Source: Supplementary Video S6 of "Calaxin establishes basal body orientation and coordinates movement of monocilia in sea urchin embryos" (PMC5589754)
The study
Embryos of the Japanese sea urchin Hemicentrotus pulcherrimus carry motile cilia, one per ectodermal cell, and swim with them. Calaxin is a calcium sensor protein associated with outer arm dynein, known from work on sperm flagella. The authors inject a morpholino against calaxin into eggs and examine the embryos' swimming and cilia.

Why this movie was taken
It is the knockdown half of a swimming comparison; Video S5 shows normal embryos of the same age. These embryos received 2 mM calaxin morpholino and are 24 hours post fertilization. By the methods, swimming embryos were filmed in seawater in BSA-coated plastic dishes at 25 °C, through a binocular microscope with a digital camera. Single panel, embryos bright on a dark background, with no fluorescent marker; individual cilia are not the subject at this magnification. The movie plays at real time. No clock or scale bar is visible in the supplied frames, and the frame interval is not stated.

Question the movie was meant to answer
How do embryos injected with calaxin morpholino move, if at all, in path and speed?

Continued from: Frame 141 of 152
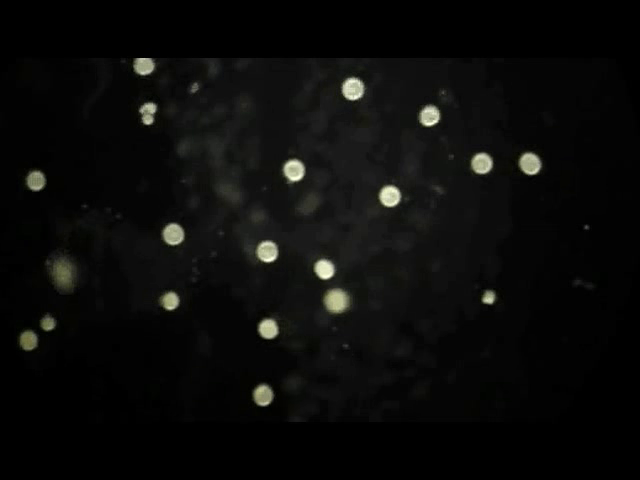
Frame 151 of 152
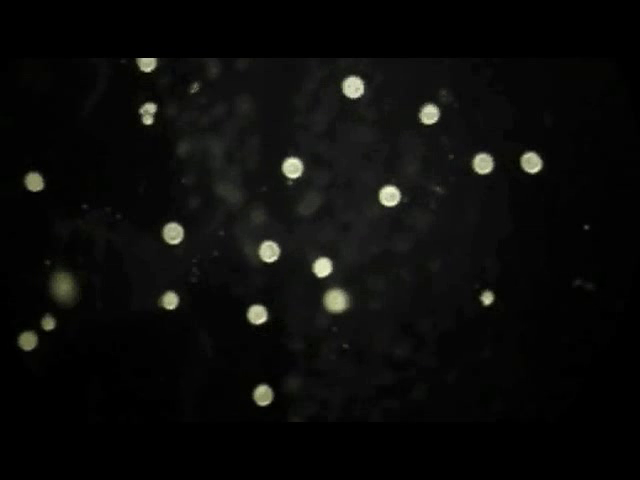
The most active knockdown embryo begins a fourth circuit as the movie nears its end, so its cilia have kept up continuous but lopsided thrust nearly throughout. The lower-central embryo runs sideways and slightly away from the lowest embryo, then bends in its usual direction until it heads almost straight away from it, covering about four-fifths of a diameter without pausing. It held this heading near frames 60 and 106, supporting a period of about 46 frames and a stable stroke asymmetry or tilted axis.

The blurred upper-left embryo advances about half a diameter. The oval embryo swings its long axis further clockwise while moving about an eighth of a diameter along its orbit: rotation without sustained travel. Others move in differing directions, some round small loops of their own, which argues against uniform drift and for individual ciliary propulsion.

Thus cilia still propel or turn a number of these embryos, but most make little progress. Attributing that, or the circling, to calaxin loss requires the normal embryos for comparison.

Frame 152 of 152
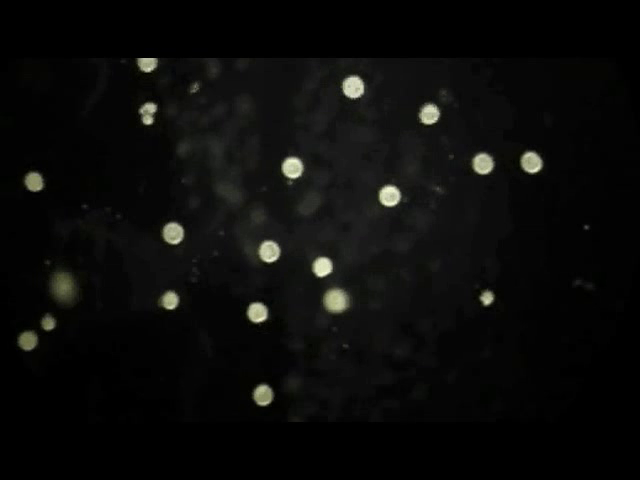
The knockdown embryos show nothing new over this last single-frame step, and the most active one is still swimming when the movie ends. The lower-central embryo advances about a tenth of its diameter, almost straight away from the lowest embryo. That is its usual pace and the heading it had reached at frame 151, so its cilia are probably still beating continuously.

The blurred upper-left embryo, the oval embryo and the rest hold position within the flicker, which over one frame does not show whether their cilia are still.

Across the whole movie, one embryo circles tightly, one blurred embryo travels more slowly on a nearly straight course, and the oval one pivots clockwise round a tiny closed orbit. At least four more, including the uppermost one and the one the blurred embryo passed, trace small loops while gaining at most one diameter, whereas a few, such as the lowest, hardly move at all. Ciliary beating therefore probably persists in many of these embryos, with residual calaxin a possible contributor, but it seldom becomes travel. Whether calaxin loss weakens or misdirects the strokes needs the normal embryos and a view of the cilia themselves.

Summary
Each ectodermal cell carries one motile cilium, in which dynein slides axonemal doublet microtubules to make a stroke. The summed strokes normally propel and rotate the embryo. Calaxin sits on outer arm dynein and, in ascidian sperm, suppresses its microtubule sliding at high calcium to shape an asymmetric wave (PMC4415241).

In this knockdown movie, cilia still drive movement, but little of it becomes travel. The lower-central embryo swims steadily, nearly a tenth of its diameter per frame, clockwise round a circle about 1.2 diameters across. Each lap takes about 46 frames and overlies the last to within a small fraction of a diameter; it closes at about frames 49, 95 and 140. The blurred upper-left embryo swims more slowly but nearly straight, gaining more than seven diameters by frame 152. The oval central embryo pivots clockwise once every 34 frames or so on a closed orbit about a fifth of a diameter wide. At least four other slow embryos also trace small loops, 0.1 to 0.2 diameters wide; the uppermost one loops about every 33 frames while creeping about a diameter. Others creep along slightly scalloped paths, and a few, such as the lowest embryo and the two-lobed body, hardly move.

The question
The movie answers the descriptive question partly. Between frames 1 and 152 most calaxin-morpholino embryos are displaced by a diameter or less. Two clearly swim, one in tight circles (frames 1, 49, 90, 120 and 152) and one nearly straight at about two-thirds that speed. Many of the rest are not inert: their small regular loops, in one embryo counter-clockwise and in others clockwise, are not what drift or flicker would give, because the stationary bodies show none.

In the normal-embryo movie, Video S5, two embryos that could be followed swim almost straight across the field. If both movies share scale and frame interval, they move about 1.3 times as fast as the circling morphant and twice as fast as the blurred one. The contrast is therefore greatest in path, and in how many embryos get anywhere. The samples are small, the scale is not given, and slow embryos may be stuck or unhealthy. Attributing the defect to calaxin loss also requires control-morpholino embryos and rescue.

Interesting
First, one embryo circles repeatedly on the same track, with a slightly flattened side always trailing, so it turns with its path and shows no obvious roll about its heading. This could mean fixed asymmetric thrust, or a tilted axis near the dish. The circling is clear, its cause uncertain. A later mouse study, citing earlier sea urchin work, says that calaxin deficiency narrows the effective stroke and disturbs basal body orientation, making ciliary movement uncoordinated (PMC6586612); misaligned strokes would give such a bias. Mapping stroke direction round a circling embryo would test it.

Second, many slow embryos spin on tiny loops. They may have torque but poorly aligned push, be loosely tethered, or be aiming along the viewing axis and held by the dish or water surface. The looping is measured; which explanation holds is open. Side-view filming, tracer beads and gentle dislodging could separate them.

Third, performance differs greatly among embryos given the same treatment. Uneven morpholino dose or residual maternal calaxin could explain this, as could general ill health; the link to dose is speculative. In zebrafish sperm, loss of calaxin removes only part of the outer arm dynein (PMC10139691), so partly working cilia are plausible; in Video S8, from one morphant, the cilia do still beat. Co-injecting a tracer, filming individual embryos, then staining each for calaxin would test the dose idea, alongside rescue with morpholino-resistant mRNA. The small far-right body, which creeps nearly its own diameter while changing profile, should be scored separately as possibly abnormal.

